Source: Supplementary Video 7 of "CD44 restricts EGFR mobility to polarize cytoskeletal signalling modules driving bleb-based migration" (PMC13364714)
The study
The authors squeeze human metastatic melanoma cells (A375M2) into a 3-µm-high gap between surfaces coated with PLL-g-PEG, so that the cells can hardly adhere. Under these conditions many cells push out one long, lasting protrusion called a leader bleb (lifetime over 25 min) and migrate. The authors ask how such a bleb is kept polarized from base to tip.

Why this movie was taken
It is part of the basic description of actin in leader blebs, and supplies measurements for a mathematical model. The cell expresses FusionRed-F-tractin, which labels actin filaments. No drug or knockdown is mentioned. One panel, fluorescence intensity in pseudocolour: dark purple is low, pale yellow is high (scale at top right, 37 to 3796). The leader bleb appears to be the long lobe in the lower part, joined by a narrow neck to the cell body at the top. Printed clock 0 to 114 s, frames about 6 s apart. Scale bar 20 µm.

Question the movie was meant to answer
How are actin filaments arranged along a leader bleb, and do they move, and if so in what direction and how fast in different parts?

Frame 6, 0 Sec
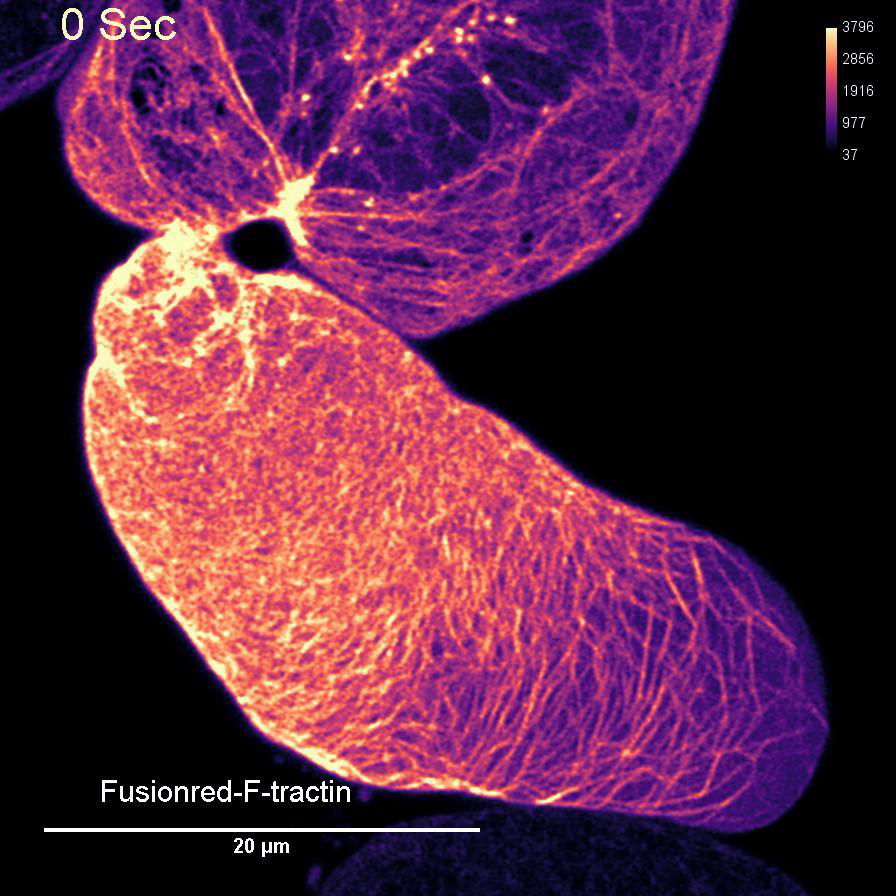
This melanoma cell has a body and a leader bleb, a pressure-driven lobe of membrane and cytoplasm. Under the membrane lies the cortex, a thin actin network that myosin II can contract. In other confined, poorly adherent cells, cortical actin flows from the bleb tip toward the neck, and friction of this flow against the walls drives the cell forward. The movie asks whether actin does so here, and how its arrangement and speed vary along the bleb.

The bleb is already long, about 35–40 µm, and its actin is strongly polarized. F-tractin reports few filaments at the very tip, where a weak diffuse signal is probably mostly unbound reporter. Just behind it, separate long filaments or thin bundles form an open lattice, many running across the bleb's long axis. Toward the base they crowd into a dense, fine mesh, and near the neck actin gathers into thick bundles and bright clumps. In the cell body, sparser cables converge on a bright focus beside the neck, as expected if contractile tension concentrates there, although myosin is not labelled.

This gradient would fit filaments forming near the tip and being swept and compacted baseward, but local differences in assembly or turnover could also produce it. One frame cannot show motion.

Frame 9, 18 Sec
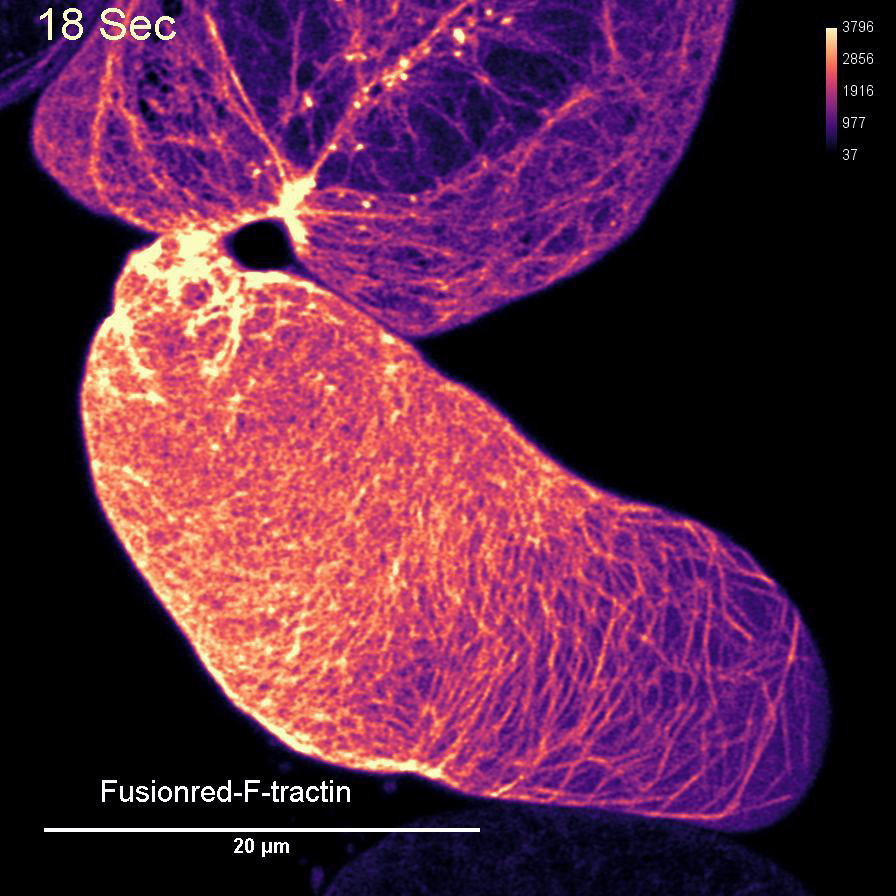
Actin in the leader bleb is flowing from tip to base, which settles what the first frame could not. Filaments behind the tip shift neckward by about 2–2.5 µm in 18 s (0.11–0.14 µm/s), while the bleb's leading edge and the actin focus beside the neck hardly move, so the cortex slides inside a nearly stationary bleb.

The dense mesh slides too; its texture can be followed over successive 6-s steps. It moves at about 0.12–0.13 µm/s along the outer flank, away from the cell body, but only 0.08 µm/s along the flank facing the body, so the cortex shears across the bleb's width.

The tip does not empty as the network leaves. By 12–18 s long filaments occupy much of the formerly filament-poor cap, so actin is probably assembling there, although diffuse reporter cannot reveal nucleation. At the base, bundles and a notch in the margin draw toward the neck at about 0.1 µm/s, as expected if myosin II pulls; in other A375 leader blebs it concentrates at the neck (PMC4522647).

The cell body blebs meanwhile. By 6 s its flank beside the neck pushes out a dim bulge about 1.3 µm deep, leaving a filament-rich edge behind, as when pressure lifts membrane off cortex. By 18 s its interior has brightened with actin.

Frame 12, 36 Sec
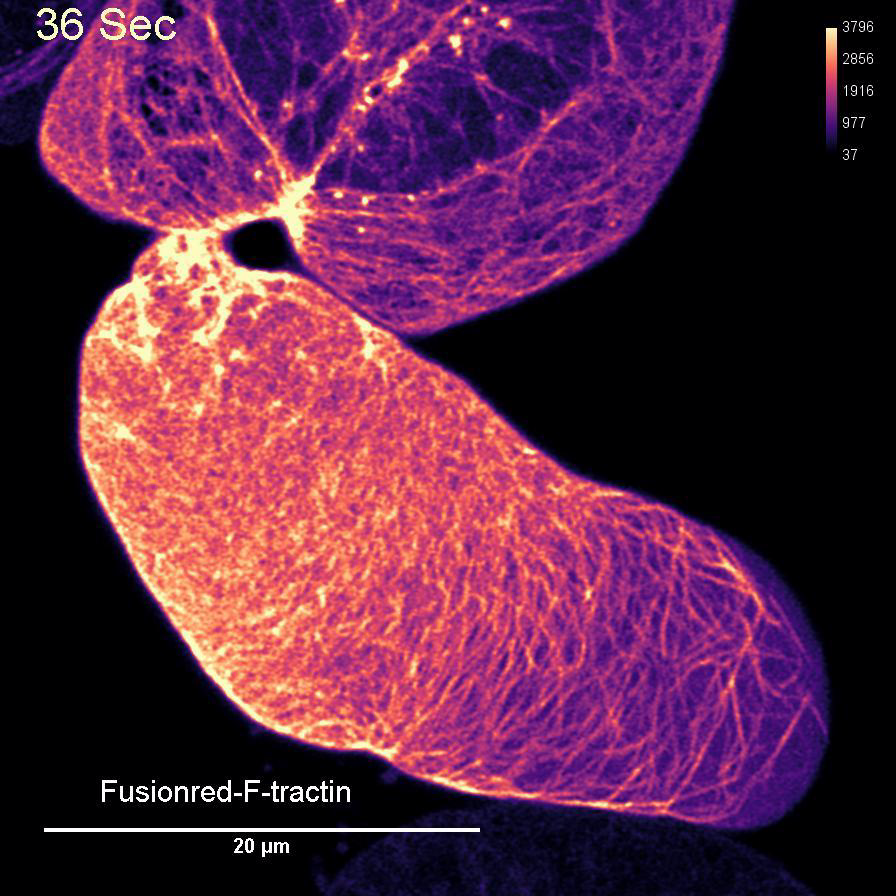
The leader bleb's actin keeps sliding tip to base while the bleb's front stays put. Near the tip, filaments move back about 2.3 µm in 18 s, roughly 0.13 µm/s. The retreating lattice leaves a wider filament-poor strip along one side of the cap, where a few long filaments now show; local assembly probably supplies them, but less evenly than the network withdraws.

Whether flow slows toward the neck depends on the flank. On the outer flank, marked by a bright kink in the margin, it holds about 0.12–0.13 µm/s to the base; on the flank facing the body it falls from about 0.085 µm/s in mid-bleb to 0.075 µm/s. Averaged across the width, flow slows by about a fifth between 0 and 36 s as the bleb widens from 12 to 17 µm, so a similar or slightly larger area of network passes each cross-section every second. Slowing therefore does little to compact the mesh, and its higher F-tractin density points to filaments added on the way.

Near the neck, a second actin clump brightens and drifts inward, consistent with contractile gathering. Arriving actin is probably dismantled at the neck, as cofilin and ADF do in other melanoma leader blebs (PMC8253594). In the body, the earlier bulge starts to shrink and its old cortical edge has nearly dissolved.

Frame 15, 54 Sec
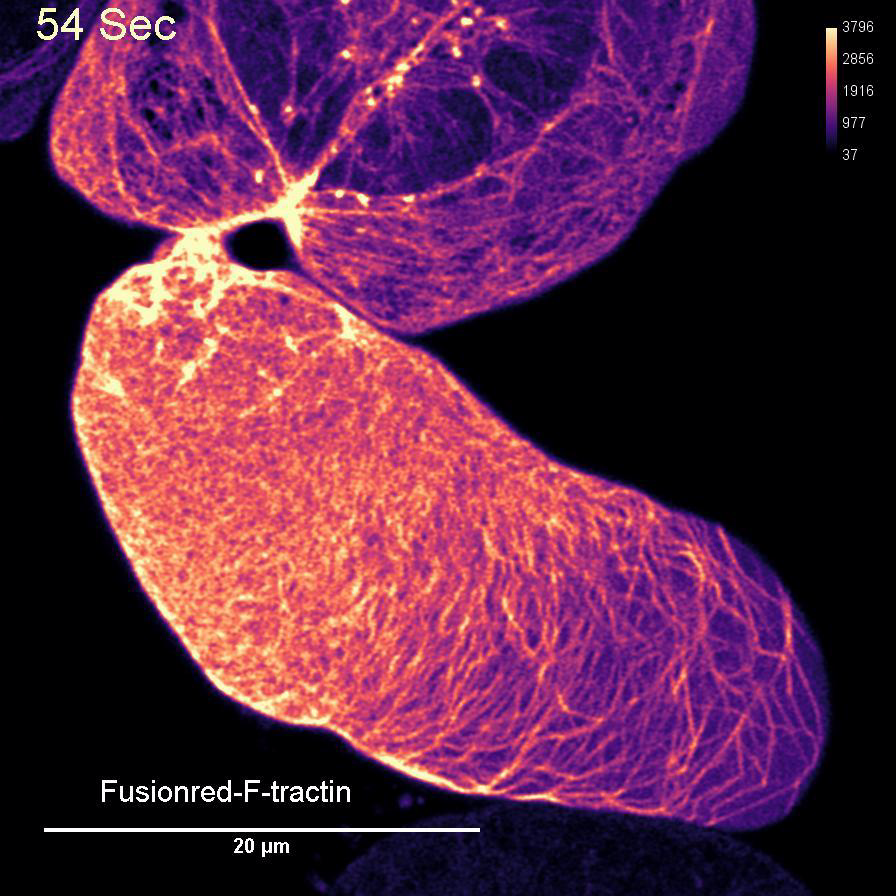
The leader bleb is refilling its cap with filaments while the older network keeps sliding neckward, so cap supply slightly outpaces withdrawal by 54 s. The strip left bare at 36 s is now crossed by long filaments reaching almost to the edge; local assembly probably supplies them, although unfolding or stretching of existing filaments is possible.

Flow still differs across the bleb more than along it. Filaments behind the tip move back about 2.3 µm in 18 s (0.13 µm/s), and the outer flank keeps about 0.12 µm/s down to the base, where the margin kink covers nearly 3 µm. The axis runs at 0.10 µm/s, and the flank facing the body at 0.09 in mid-bleb and 0.07 near the base. The outer path round the bend is the longer one, which may be why it carries faster flow. Past the notch, the small basal lobe shrinks as its bundles crowd into the neck, as contraction would produce.

The cell body pushes out a new, dim bulge on its far flank by 42 s, reaching about 1.4 µm and spreading along the edge. A filament-rich edge remains beneath it, suggesting that membrane detached under pressure, and filaments already enter its older part by 54 s. The bulge beside the neck retracts by about half a micrometre.

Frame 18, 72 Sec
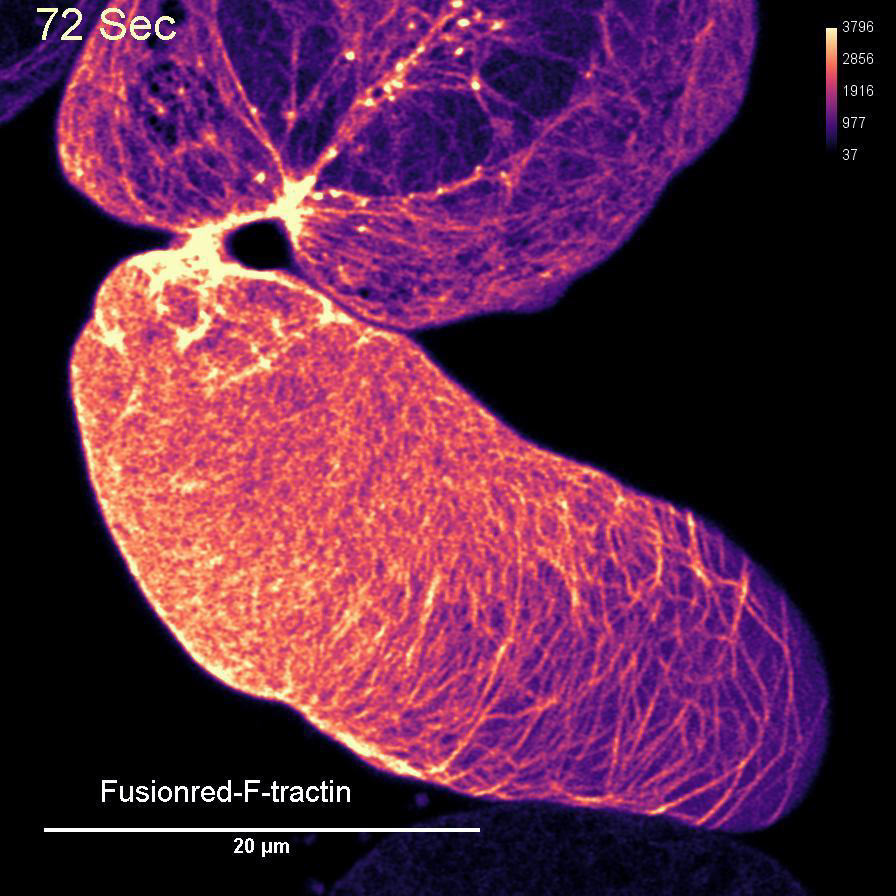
The leader bleb's actin flow is speeding up in its front part. Near the tip filaments now move back about 2.6 µm in 18 s (0.14 µm/s, from about 0.13), and the middle of the bleb gains slightly, while the base keeps its earlier pace: about 0.12 µm/s on the outer flank and 0.075 on the flank facing the body. An unchanged base argues against a timing error and suggests stronger pull or less drag farther forward, which the movie cannot separate.

The front stays put and the cap thins a little as the lattice withdraws, re-exposing a filament-poor strip that was crossed at 54 s. Since 18 s cap filament cover has only fluctuated modestly, so supply looks uneven rather than clearly pulsed. Mid-bleb, a bent filament and neighbouring loop become one long, straighter bundle across the axis, probably through crosslinking or tension.

At the base, the small lobe has merged into the neck, a new notch indents the margin beside an inward-moving clump, and a transverse cable forms across the flank facing the body, suggesting repeated local contraction. In the body, filaments now occupy the formerly dim flank bulge, consistent with cortex rebuilding beneath detached membrane, and a new dim bulge begins on the side facing the leader bleb.

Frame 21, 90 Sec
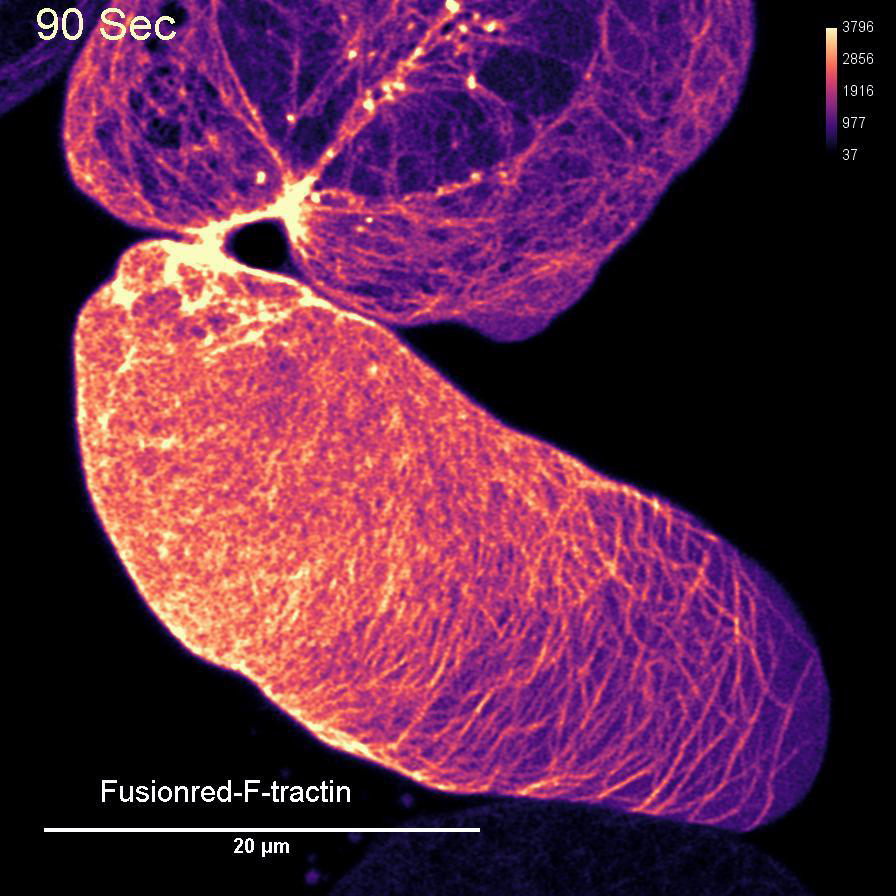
The leader bleb's flow gains speed through its middle and now converges on the base. Mid-bleb actin moves at about 0.13 µm/s on the outer flank, 0.12 along the axis and 0.11 on the flank facing the body, each roughly 0.015 µm/s faster than in the previous 18 s; filaments near the tip hold about 0.145 µm/s. Near the neck the flank facing the body still moves at only 0.075 µm/s. More network thus enters the base each second than before, yet F-tractin there does not brighten, so disassembly or clearance through the neck probably keeps up.

F-tractin density still rises more steeply toward the base than the slowing explains, which supports net filament addition along the way.

The front remains fixed. A filament-poor strip persists at the cap, although a new curved filament near its edge suggests continuing local supply.

At the base, the new notch advances about 1.5 µm and the lobe beyond it shrinks toward the neck, repeating the earlier cycle and supporting serial contraction. On the body's side facing the bleb, the dim bulge that began at 72 s reaches about 1.6 µm and widens toward the neck. Filaments fill its older part first, leaving only the newest edge dim, so membrane detachment and cortex repair advance together.

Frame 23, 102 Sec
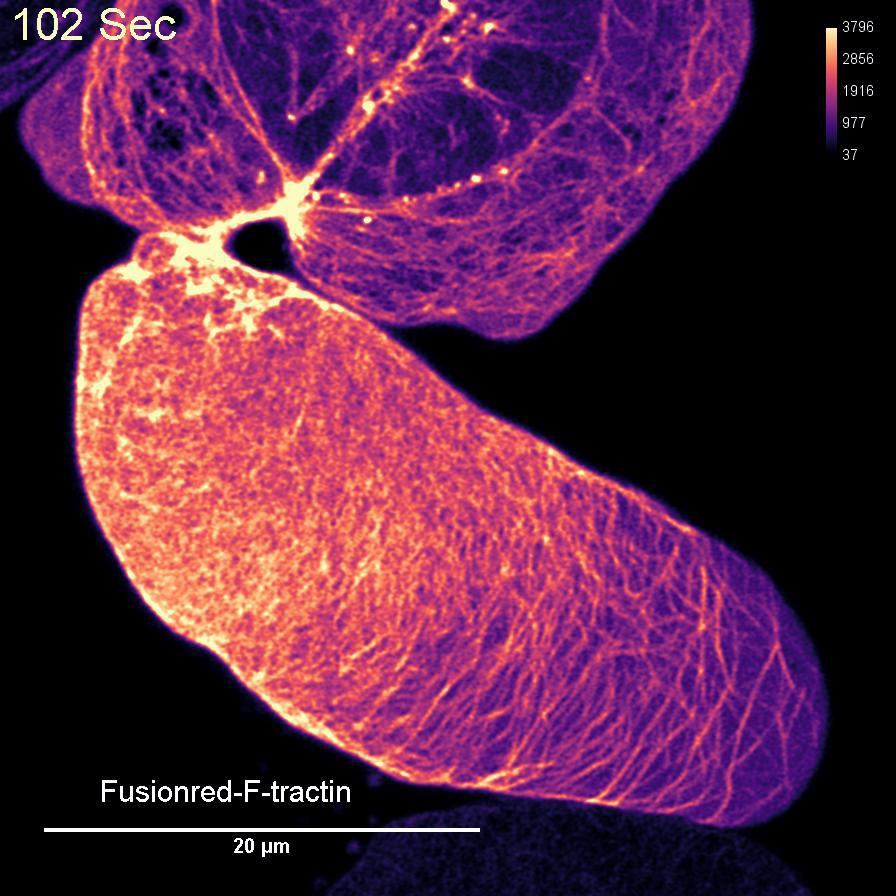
The cell body has just blebbed again, on the same flank near the neck that blebbed at 6 s and had since fully retracted. A dim bulge grows about 1.5 µm within 6 s, then only about 0.5 µm in the next 6 s. The old filament-rich edge recoils inward by roughly half a micrometre as the membrane leaves it and a little more by 102 s, as expected if cortex freed from the membrane contracts while pressure inflates the bleb. On the side facing the leader bleb, the earlier bulge has stopped growing and filaments now reach its edge, consistent with cortex rebuilding within about 12 s.

The leader bleb's front does not respond. Its flow is now at its fastest: filaments near the tip, including the curved one at the cap, move back about 1.8 µm in 12 s (0.15 µm/s), with thin filaments lying ahead of them, supporting continued tip supply. The outer flank moves at about 0.15 µm/s in mid-bleb and 0.13 near the base, the flank facing the body at 0.11 and 0.08. The acceleration began before this body bleb, so the bleb did not start it. Near the neck, the transverse cable gathers into star-shaped clumps, probably by myosin-driven contraction.

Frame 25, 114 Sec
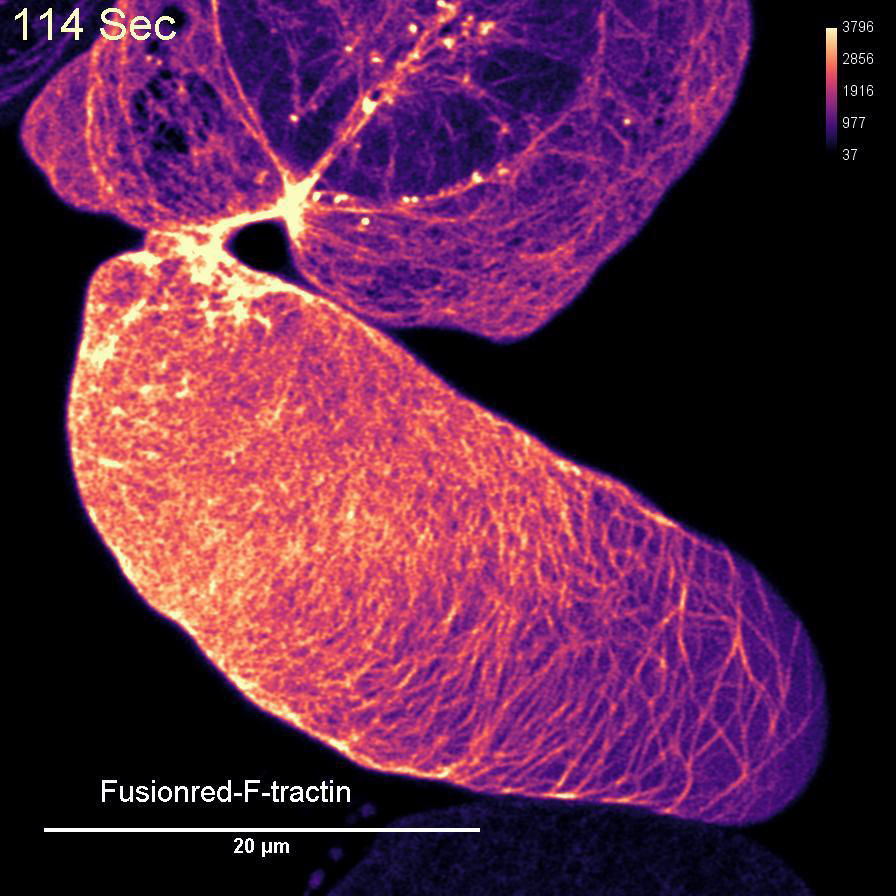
The cell body is rebuilding cortex inside its newest bleb. The bulge near the neck has almost stopped growing, and within 12 s its dim interior brightens with fine filaments that reach the membrane. The old cortical edge beneath it is still bright, so the new cortex assembles before the old one is dismantled; after the bleb at 6 s on this flank, the old edge took about 25–30 s to dissolve.

The leader bleb keeps sending actin baseward at its raised speed. The cap junction moves about 1.8 µm (0.15 µm/s), the outer flank of mid-bleb and the margin kink about 0.15 µm/s, the flank facing the body 0.11 µm/s in mid-bleb and 0.09 near the base, and the notch at the neck about 0.09 µm/s. The lobe beyond that notch collapses into the neck. Thin filaments still occupy the cap ahead of the junction, so supply probably continues.

At these speeds a filament would cross the bleb in roughly 5 min, so cortex must be renewed at least about five times in a bleb's lifetime. Yet the front has not advanced over 114 s, even as flow quickened: here the flow appears to slip, perhaps because friction is low or the neighbouring cell obstructs the bleb.

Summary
A leader bleb is a pressure-filled lobe lined by a thin actin cortex. Here it keeps its base-to-tip polarity while the cortex moves through it. From 0 s, F-tractin reports few filaments at the tip, an open lattice behind it, a dense mesh toward the base, and bundles and clumps at the neck. By 18 s the whole network was visibly sliding neckward, and it kept doing so to 114 s while the front stayed almost fixed. From about 54 s the flow quickened in the front and middle of the bleb, but hardly at the base. New filaments reappeared in the cap, notably by 18 and 54 s, probably through local assembly. At the base, notches and small lobes were drawn into the neck in succession, as expected from myosin-driven contraction, although myosin is not labelled. Arriving actin is presumably dismantled or recycled there. The cell body meanwhile blebbed four times: beside the neck at 6 s, on the far flank from 42 s, facing the leader bleb from 72 s, and beside the neck again at 96 s. Filaments filled each bulge.

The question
The movie answers arrangement, direction and speed for this one cell. Filaments form a tip-to-base density gradient (0 s, persisting at 114 s), with many long filaments crossing the axis behind the tip. Actin flows from tip to base throughout, and the dense mesh can also be followed over 6-s steps. Near the tip, speed rises from about 0.12 µm/s in 0–18 s to 0.15 µm/s in 90–114 s. The outer flank, away from the body, runs at 0.12–0.15 µm/s in mid-bleb and 0.12–0.13 near the base; the flank facing the body runs at 0.08–0.11 and 0.07–0.09. Flow thus varies across the bleb as much as along it. Averaged across the width, it slows from about 0.13 to 0.09–0.10 µm/s as the bleb widens. In the paper's companion movie, an untreated-control bleb has the same arrangement and flows near 0.1 µm/s, against about 0.03 µm/s with jasplakinolide, which stabilizes filaments.

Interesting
1. Filaments are probably added along the whole bleb, not only at the tip. Widening largely offsets slowing, so over the first 36 s the network is hardly compacted, yet F-tractin carried past each cross-section rises more than twofold from tip to base. Fairly sure of the mismatch, less of the cause: this is one optical plane, and reporter is not strictly proportional to actin. Photobleaching or single-molecule actin speckles, with formin or Arp2/3 inhibition, would map assembly and turnover.

2. Flow quickened by about a fifth in the front and middle while the base barely changed. The change is clear, its cause is not: stronger contraction, softer cortex or lower drag could each do it, and one event cannot tell. Longer recordings with myosin II imaged, then ROCK inhibition or neck ablation, would test this, and whether the serial notches and lobes drawn into the neck mark pulsed contraction.

3. Body bulges regain filaments within about 12 s, whereas the leader bleb's cap stays filament-poor. Flow may clear the cap as fast as it is supplied, or nucleators or membrane–cortex linkers may be scarce there. The contrast is fairly secure, the cause is not. Imaging ezrin and formins, and slowing the flow, would separate these explanations.

